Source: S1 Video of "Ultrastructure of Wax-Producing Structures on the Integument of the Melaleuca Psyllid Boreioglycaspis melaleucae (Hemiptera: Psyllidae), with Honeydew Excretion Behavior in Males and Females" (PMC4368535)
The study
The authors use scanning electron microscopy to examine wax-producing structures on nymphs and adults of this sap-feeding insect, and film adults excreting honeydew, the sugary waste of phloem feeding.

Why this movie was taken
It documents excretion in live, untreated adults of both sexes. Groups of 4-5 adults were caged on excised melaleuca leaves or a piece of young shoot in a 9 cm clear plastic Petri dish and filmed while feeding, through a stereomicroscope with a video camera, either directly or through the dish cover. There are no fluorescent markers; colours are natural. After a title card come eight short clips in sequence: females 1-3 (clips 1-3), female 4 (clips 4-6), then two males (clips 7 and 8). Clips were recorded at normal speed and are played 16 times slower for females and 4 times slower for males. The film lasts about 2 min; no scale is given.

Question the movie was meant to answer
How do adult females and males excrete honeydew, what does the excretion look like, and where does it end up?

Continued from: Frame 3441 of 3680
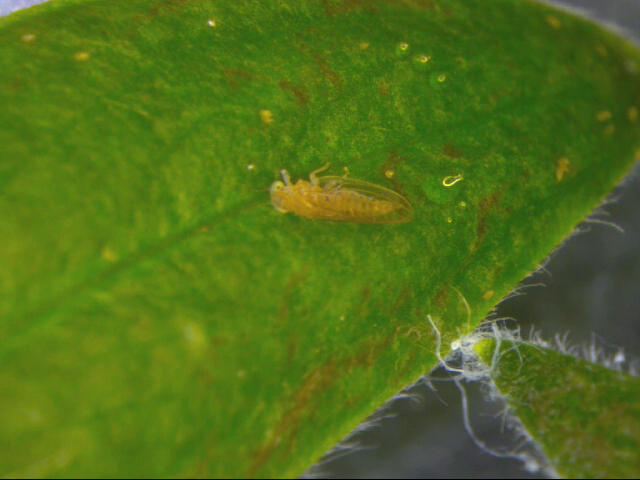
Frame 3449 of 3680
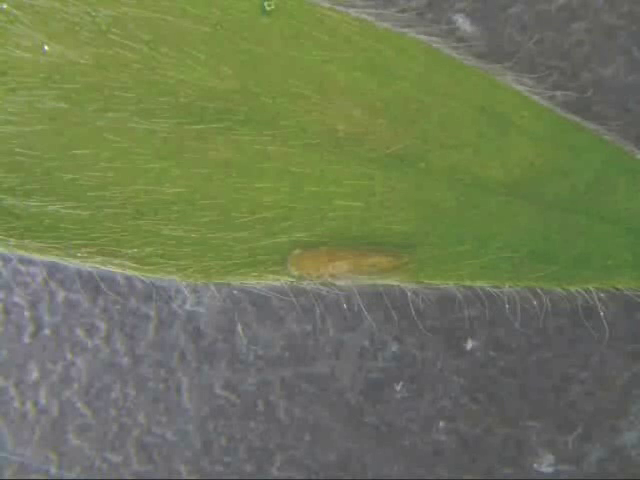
The record moves to the second male, who rests along the hairy leaf margin and excretes nothing yet. His blunt head end sits just inside the edge, and his abdomen lies level under the wings, narrowing to a tip with no droplet that can be made out. Only about 60 milliseconds of his real time pass, so this stillness cannot show whether his hindgut is filling or whether he is feeding; his stylets can't be seen.

His position makes a different test from the first male's. The leaf hairs could hold a bare liquid droplet off the surface or snag it close to his body, while a small sideways bend of the abdomen might carry the waste over the edge. The leaf close around him shows no obvious droplets. One glassy, ring-like body, probably an uncoated honeydew droplet, lies more than two body lengths away across the blade, but its source is unknown.

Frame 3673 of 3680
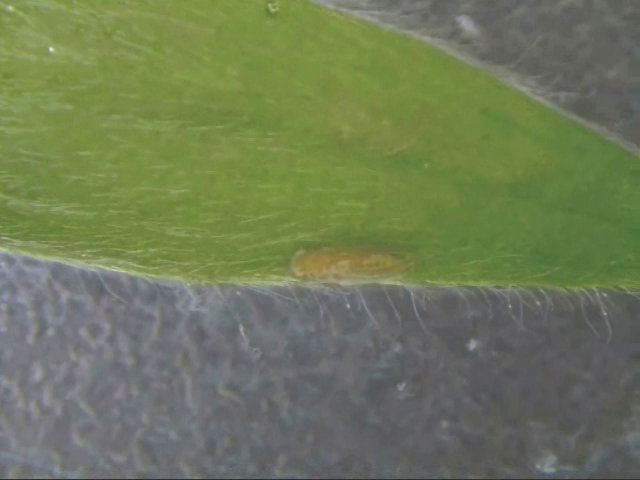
The second male shortens his abdomen and may set a small droplet down just behind himself. About half a second of real time into his clip his tapered rear becomes blunt, and it stays drawn in for about 0.4 seconds. During this a small bright spot appears just behind the abdomen, by the wing tips, at a place where no such spot was visible while he rested. It is brightest while the abdomen is short. As the abdomen lengthens again under the wings the spot fades but can still be made out in the same place on the leaf for roughly half a second more, while his head keeps its place on the margin.

A glossy droplet laid on the leaf would behave like this, and the position fits the first male's gentle deposit close by. However, the picture softens just as the abdomen shortens, and a glint from a wing tip or from the exposed terminalia could look similar, so this is a probable excretion and not a confirmed one. He shows neither the first male's clear sideways curl nor any throw; from this angle the bend could be mostly downward.

The sex difference therefore rests on six female throws of white, probably wax-coated pellets, one male's glossy droplet touched off onto the leaf, and one probable male deposit.

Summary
Adult psyllids feeding on sugary sap must shed surplus liquid without fouling themselves. Other psyllid females coat honeydew with wax from pores around the anus (PMC3677883); here a coat is inferred from white pellets that landed without visible wetting.

Females 1, 2 and 3 each threw one pellet (by frames 529, 921 and 1465; about 18, 31 and 49 s of film). Female 4 threw three (by frames 2057, 2361 and 2817; about 69, 79 and 94 s). Each abdomen shortened in view, probably by lifting, and the wings shifted or parted; in females 2 to 4 the pellet came up between the wings. It was held for about 0.1–0.5 s of real time, then launched between two recorded images about 30 ms apart. Pellets landed about half to a little over three body lengths away (head to abdomen tip), on the right of females 1–3 and the left of female 4.

The first male bent his abdomen sideways and down until its tip touched the leaf, left a glossy droplet there, and withdrew, all in a little over 2 s of real time (frames 2977–3441; about 99–115 s). The second male shortened his abdomen while a small bright spot appeared just behind it, probably a droplet (by frame 3673; about 122 s).

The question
The movie answers this well for females, and for males from one clear case. Females hold a compact white pellet, probably lift the abdomen to present it, and throw it clear of the body, though it stays on the leaf (frames 377–529, 641–921, 1041–1465, and female 4's throws by 2057, 2361 and 2817). The first male touches off a translucent droplet about a third of a body length from his resting tip (contact near 3088). The second male's deposit is probable but not confirmed (3449–3673). Honeydew emergence and wax coating were not seen in females, and launch mechanics are only partly resolved. This matches the Asian citrus psyllid, in which females propel white pellets and males lay clear droplets (PMC3677883).

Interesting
1. Presenting and throwing are separate acts. Pellets waited above the wings, female 4 presented one pellet twice before throwing it, and in females 1 and 3 the abdomen was extended by the first image after launch. A thrust of the abdomen tip is likely, but an anal squeeze could contribute. High-speed side-view filming would separate them.

2. Female 4 threw all three pellets to her left, but the range varied from under one to a little over three body lengths, while females 1–3 all threw right. Each animal may favour a side, or posture and leaf slope may set it. I am confident of the landing spots, not the cause. Repeated throws by marked females, with pellets weighed, would test this.

3. Pellets look dull under the translucent wings and turn white abruptly as they come above them. In female 3 the dull look was steady for about 0.4 s before the jump. The coat was therefore probably complete before the pellet was presented, so this whitening is not wax being added. Filming from emergence, with electron microscopy of pellets taken at different times, could show when wax is laid. Blocking the wax pores should produce wetter pellets if they supply the coat.

4. Heads stayed almost fixed during every throw and the first male's bend, so excretion may not interrupt feeding. This is moderately likely, but no stylets were visible. Electrical penetration graph recordings synchronised with video would show whether phloem ingestion continues.

